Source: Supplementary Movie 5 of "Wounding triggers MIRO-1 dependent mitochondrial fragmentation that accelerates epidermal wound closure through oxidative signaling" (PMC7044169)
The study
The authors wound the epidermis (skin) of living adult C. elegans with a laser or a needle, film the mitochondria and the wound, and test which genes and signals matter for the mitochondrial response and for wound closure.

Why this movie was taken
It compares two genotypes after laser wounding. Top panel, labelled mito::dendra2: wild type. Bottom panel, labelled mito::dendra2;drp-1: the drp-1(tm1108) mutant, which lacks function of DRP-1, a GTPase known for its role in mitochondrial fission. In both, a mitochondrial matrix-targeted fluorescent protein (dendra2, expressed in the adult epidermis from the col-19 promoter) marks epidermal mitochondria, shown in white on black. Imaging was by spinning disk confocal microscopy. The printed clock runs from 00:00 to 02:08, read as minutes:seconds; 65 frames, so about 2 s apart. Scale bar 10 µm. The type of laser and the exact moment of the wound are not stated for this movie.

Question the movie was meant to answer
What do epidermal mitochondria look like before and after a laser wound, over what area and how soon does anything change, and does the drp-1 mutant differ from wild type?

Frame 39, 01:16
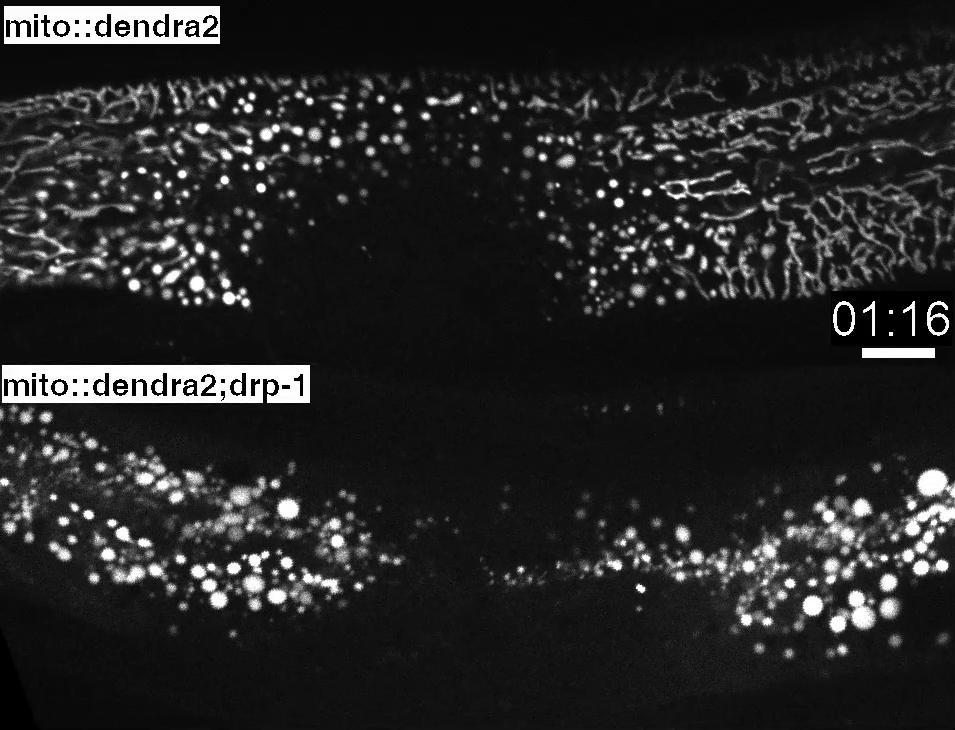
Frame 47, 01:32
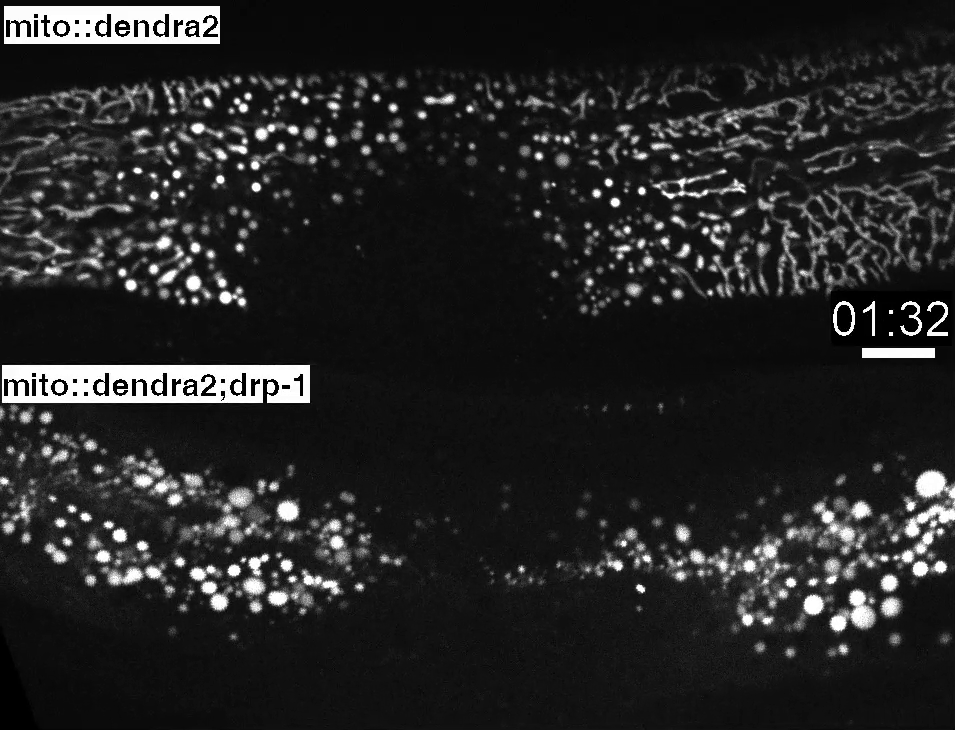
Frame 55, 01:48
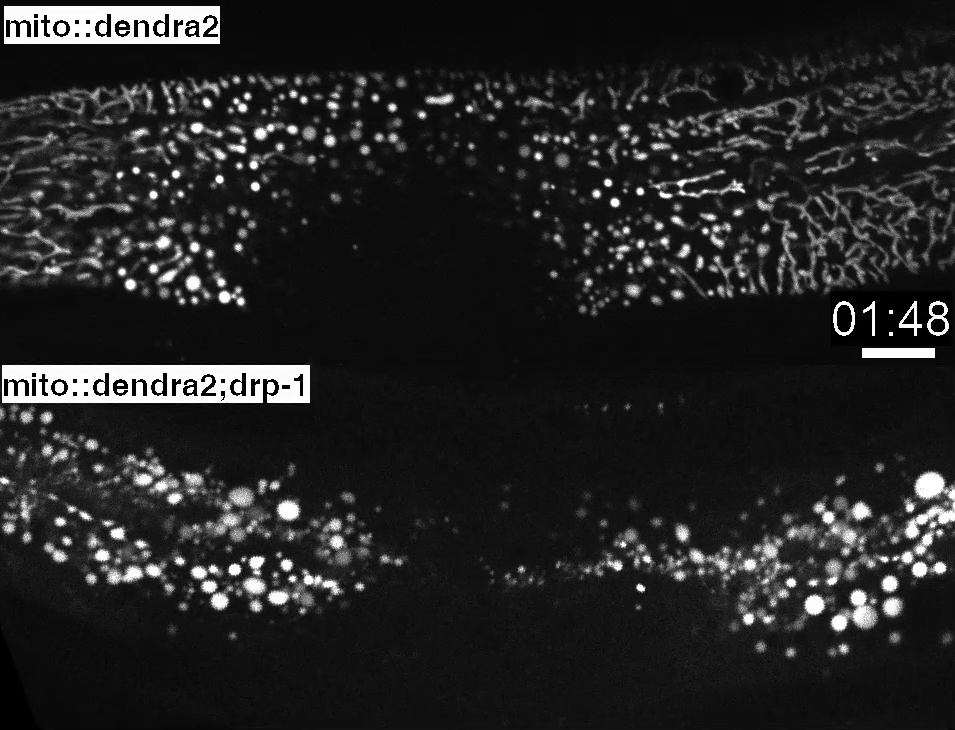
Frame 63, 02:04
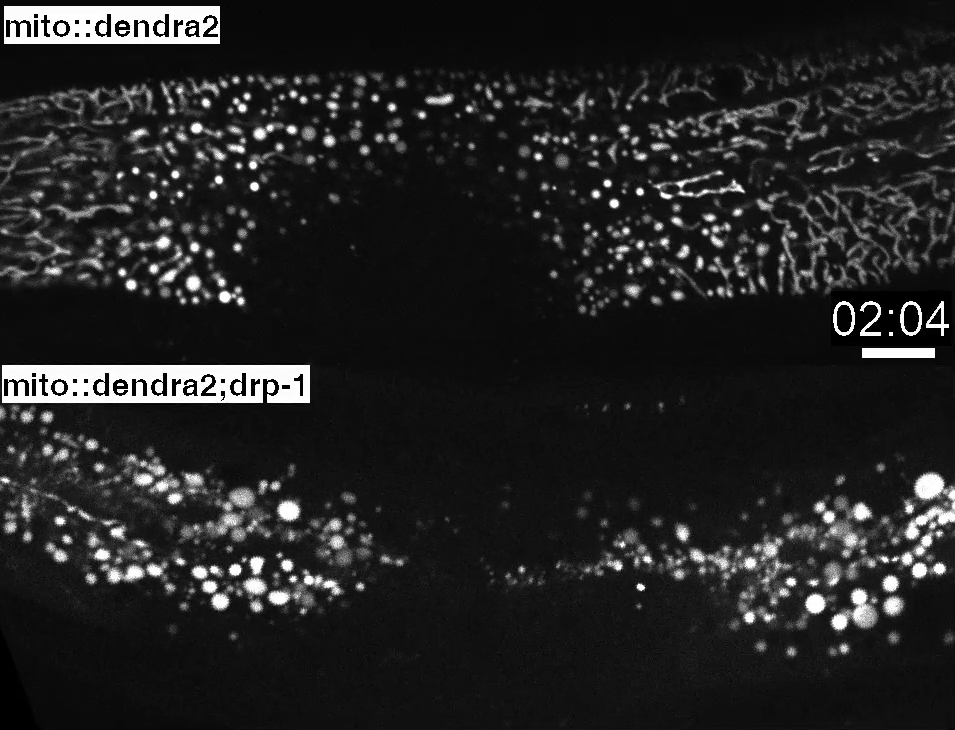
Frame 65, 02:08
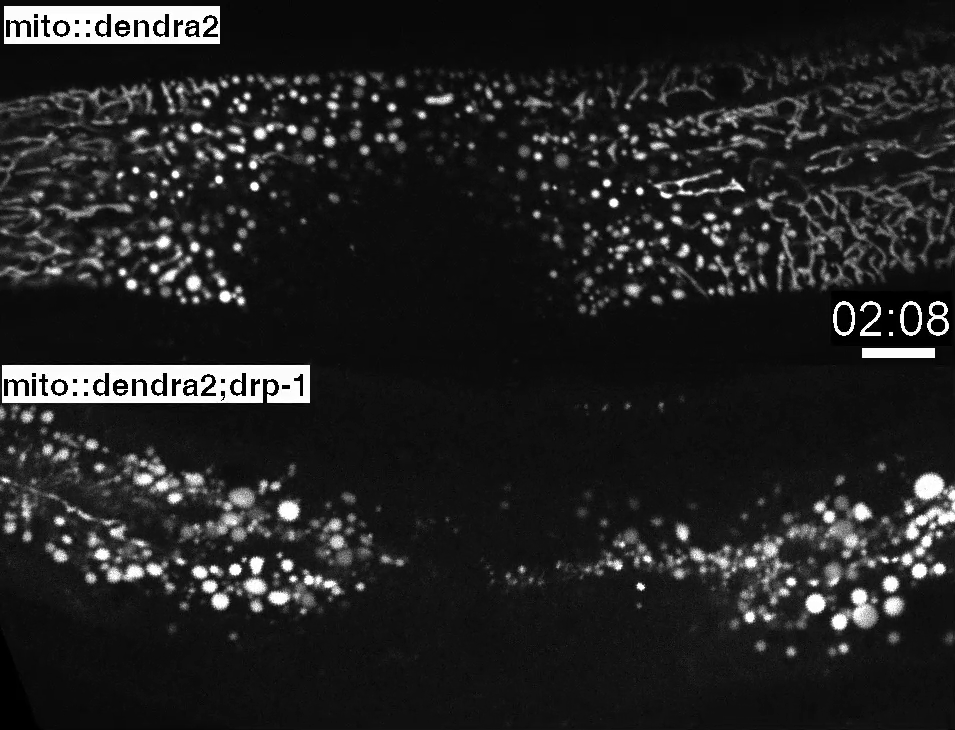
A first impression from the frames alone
Beaded mitochondrial matrix returns locally to a thin tubule within two minutes, without DRP-1. Frames: this stretch is a smooth tubule before the wound and a row of separate spheres by about 01:24. From about 01:40 its smaller beads grow tails towards each other, and by about 01:56-02:04 a thin, nearly continuous strand with small swellings runs along the old path. Larger beads of the same row nearer the wound, and the opposite arm, do not recover. Inference: some breaks were probably pearling with thin links still intact, so matrix flowed back as swelling or tension eased. True refusion or a small focal change are alternatives. If real, loss of matrix continuity overstates fission in this assay, and recovery begins far from the wound and in the thinnest parts.

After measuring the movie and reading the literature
One beaded mitochondrion becomes thread-like without DRP-1
In one worm lacking the mitochondrial division protein DRP-1, one row of six mitochondrial beads formed after a laser wound largely stretched back towards a thin, nearly continuous thread within about 40 seconds; whether the beads had stayed connected was not tested.

The decisive test, whether the beads stayed joined by membrane, cannot be run here: only the matrix is labelled, in one plane, in one drp-1 animal. What follows is one row of six beads.

After laser wounding, mitochondria in the worm's skin round up. The paper calls this fragmentation and shows that it does not need the fission protein DRP-1. The first reader saw one beaded stretch in the mutant turn back into a thread. The shape change is real.

About 57 µm from the wound (an estimate), a smooth tubule became rods and then round beads by frames 40-43. From frames 45-49, a little earlier than reported, beads lengthened along the old track. Five of six passed an aspect ratio of 1.7, two reaching about 3.1; the largest barely changed. All six gap windows brightened while bead peaks dimmed, though two gaps stayed weak.

From frame 47 the strip's total signal changed by only 3%, and four neighbouring objects did not elongate. Bead spacing did not grow. Focus or stretch is therefore a poor explanation. Against this, the strip lost about a fifth of its signal between frames 29 and 47, early saturation hides some brightness, and neighbour spacing shifted by up to 5%. Coverage of the path reached 1.00 but had been 0.79-0.91 earlier with dark gaps, so it does not prove continuity.

The best reading is reversal of pearling: a tubule squeezed into beads that stay linked, then relaxes. This is inference. At the round stage three gaps read as background. Fragments that lengthen and abut, or that fuse again, remain possible. Cause is untested.

The event is rare: 4 of 54 tracked round beads in the panel, all in this row, with no like recovery in the mid-left or right regions. No clear repeat appeared in five other movies, but only Movie 6 was measured usefully.

The nearest paper I opened shows fungal mitochondria lacking the DRP-1 homologue beading under peroxide, with visible outer-membrane links, and starting to recover in about five minutes. What is left as new is one example in wounded animal skin. A review warns that matrix images alone cannot prove membrane continuity.

The source paper reports recovery over hours to a day after needle wounds. Its figure of this experiment, Supplementary Fig. 3b,c, shows one image at two minutes and a distance plot. I found no minute-scale recovery in drp-1 there. An outer-membrane marker, or photoconverting one bead, would decide it.

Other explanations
1. Separate fragments that re-elongate and abut without lasting connection: about 25%. FOR: background-level gaps when round, weak end gaps. AGAINST: several neighbours extend along one line at the same time.
2. True fission without DRP-1, then re-fusion: about 12%. FOR: fusion genes are intact; a nearby pair of beads seems to merge (by eye). AGAINST: beads elongate before they touch; the paper's recovery takes hours.
3. A strand already present that moved into focus: about 6%. FOR: one plane, body jolts, earlier fall in strip signal, up to 5% change in neighbour spacing. AGAINST: beads dim and thin while gaps brighten, with a near-constant total and unchanged neighbours; onset precedes the jolt at frames 55-57.
4. Stretch by body movement: about 1%. Bead spacing does not grow.
5. Bleaching or display: about 1%. Neighbours and strip total are steady over frames 47-65.

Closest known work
Nearest, opened in passages: PMC9410301. Aspergillus nidulans lacking DnmA (the DRP-1 homologue) or FisA: H2O2 turns filaments into globules joined by thin outer-membrane filaments, and filaments start to recover by about 300 s; a calcium chelator prevents the constrictions. Same: fission-null, beading, return within minutes. Different: fungus, chemical stress, many hyphae, membrane links seen. Left as new: one example in living animal skin after a laser wound, without the links shown.
PMC13627768, opened in passages: pearling review; calls reversal common and says matrix-only images cannot prove continuity of both membranes. The primary papers it cites (Landoni, Sturm) were not opened.
Abstract or opening only: PMC11853634, pearl-necklace mitochondria from imaging light when fission is restricted (light could contribute here too); PMC5472732, inner-compartment constriction potentiated by Drp1 inhibition; PMC5762872, fission-independent rounding after loss of membrane potential.
PMC7044169 (source, opened in passages): recovery over hours to 24 h.

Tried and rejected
Focus change as the main cause: disfavoured by near-constant strip signal in frames 47-65 and unchanged neighbours, not fully excluded. Body stretch: rejected, spacing does not grow. Second jolt as trigger: rejected, elongation starts about 10 frames earlier. Field-wide recovery: rejected. Automated search: it finds the row (4 of its 6 drp-1 flags from frame 43), but its wild-type, Movie 1 and Movie 6 flags that I viewed were background tubules, overlaps or touching beads. The wild-type bead at x 45, y 181 elongates while dimming, so focus is not excluded. Coverage as proof of continuity: dropped, because it was already high in frames 29-37 with gaps dark.

